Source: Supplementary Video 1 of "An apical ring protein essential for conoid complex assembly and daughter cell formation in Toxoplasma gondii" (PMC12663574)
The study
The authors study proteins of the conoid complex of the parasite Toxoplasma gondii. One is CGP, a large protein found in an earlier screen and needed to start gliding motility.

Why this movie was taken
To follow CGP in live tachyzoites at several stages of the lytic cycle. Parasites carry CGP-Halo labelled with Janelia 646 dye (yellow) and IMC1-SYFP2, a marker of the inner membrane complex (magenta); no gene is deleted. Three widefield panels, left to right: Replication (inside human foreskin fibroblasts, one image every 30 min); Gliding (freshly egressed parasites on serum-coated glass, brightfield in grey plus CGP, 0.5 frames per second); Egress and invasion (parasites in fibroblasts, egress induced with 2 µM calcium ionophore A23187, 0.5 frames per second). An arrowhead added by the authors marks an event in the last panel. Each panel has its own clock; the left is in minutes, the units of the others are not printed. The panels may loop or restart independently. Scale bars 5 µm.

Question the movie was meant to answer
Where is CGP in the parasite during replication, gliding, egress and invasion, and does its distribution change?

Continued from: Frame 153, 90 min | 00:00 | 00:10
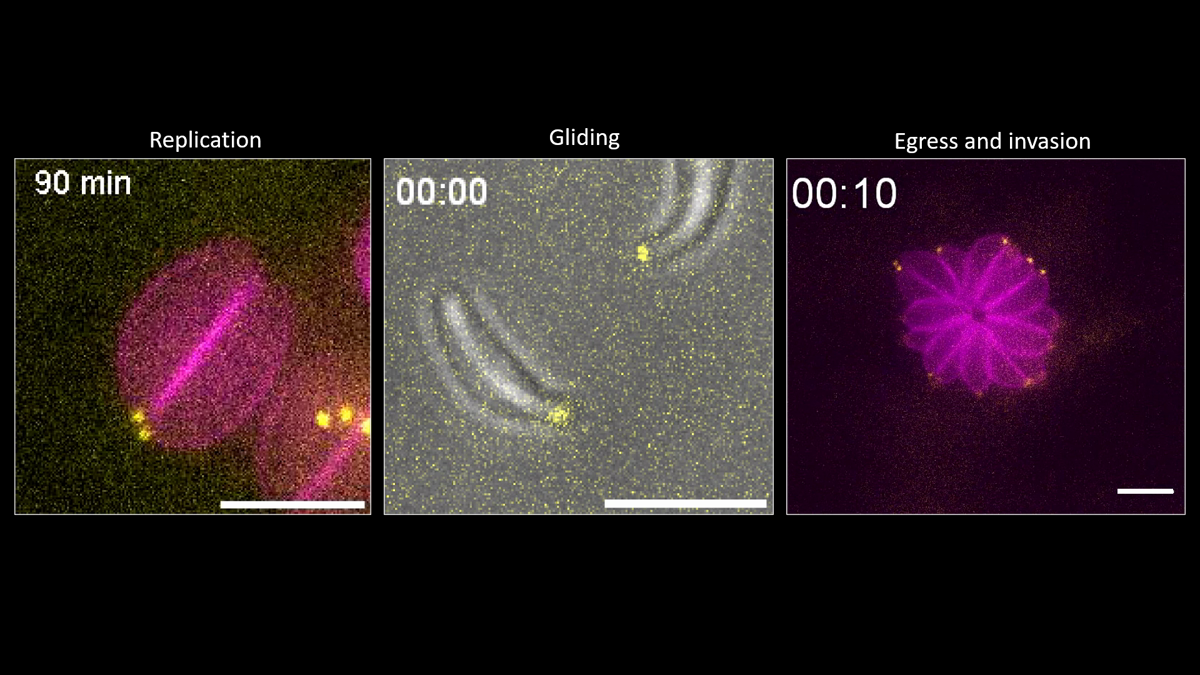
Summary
Toxoplasma tachyzoites build motility and secretion around an apical complex, and CGP marks that end in nearly every parasite whose apex is in focus. In the replication panel, two mothers keep apical CGP to 150 min. Each then gains an internal CGP focus (180 min), resolved as a pair by 210 min. IMC1 rises inside the mothers at 240 min, probably as daughter scaffolds grow, and by 300 min two parasites have become four, with CGP again only at apical ends. This is endodyogeny: daughters assemble their own apical complexes inside the mother. A second vacuole appears to run through the same sequence earlier, though only part of it is in view.

On glass, one tachyzoite glides apex-first for 28 s, turning roughly one and a quarter circles at about 0.9 µm/s while its neighbour stays still. With ionophore, the rosette holds until one parasite moves (00:12), begins to splay at 00:16, has broken up by 00:18 and disperses by 00:22. From 00:26 the arrowhead-marked parasite advances; between 00:30 and 00:34 a waist travels down its body from about 2.7 to 4.7 µm behind the apex, and by 00:36 it is a smooth oval that slows and nearly stops by 00:50. This is what invasion through a moving junction should look like, and the authors label it as invasion; myosin A probably drives it.

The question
CGP is a compact spot at the apical tip in resting, gliding, egressing and probably invading parasites. It shows no visible redistribution when motility starts or stops; missing spots are best explained by tilt or defocus. Its pattern changes only during replication, when daughter foci are added while mothers keep theirs to at least 240 min. The answer is clear for gliding (00:00–00:28) and replication (180–240 min, then 300 min), good for egress where apices stay in focus (00:12–00:22), and fairly good for invasion (00:28–00:58), where CGP stays apical as the waist passes but no host membrane or junction is labelled. Widefield resolution cannot place CGP within the conoid or exclude submicron shifts, such as with conoid extrusion.

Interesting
First, CGP foci appear about 60 min before clear internal IMC1, suggesting early recruitment to daughter apical complexes; the conoid is known to form first in the daughter scaffold (PMC4711953). Images every 30 min put the lag anywhere between 30 and 90 min, and maternal IMC1 could hide faint buds, so I am fairly confident of the order, less of the interval. Co-imaging with centrin and an early bud marker, or expansion microscopy, would test it.

Second, maternal CGP persists beside daughter foci at 240 min. At 270 min there are still probably six foci, two close doublets at the ends and two dimmer single spots elsewhere, and at 300 min only the end foci remain. The single spots could be maternal CGP displaced and then lost with the old conoid while daughters use new protein; recycling or defocus remain possible, so confidence is low to moderate. Pulse-chase with two Halo dyes, imaged in three dimensions, would separate old from new CGP.

Third, one parasite moves about 4 s before its rosette begins to break up, although all share a vacuole and ionophore. Calcium response or motor readiness may differ between siblings, or the leader may merely be less confined. The event is clear, its cause uncertain. A calcium reporter and a vacuole-membrane marker across many rosettes would distinguish these.

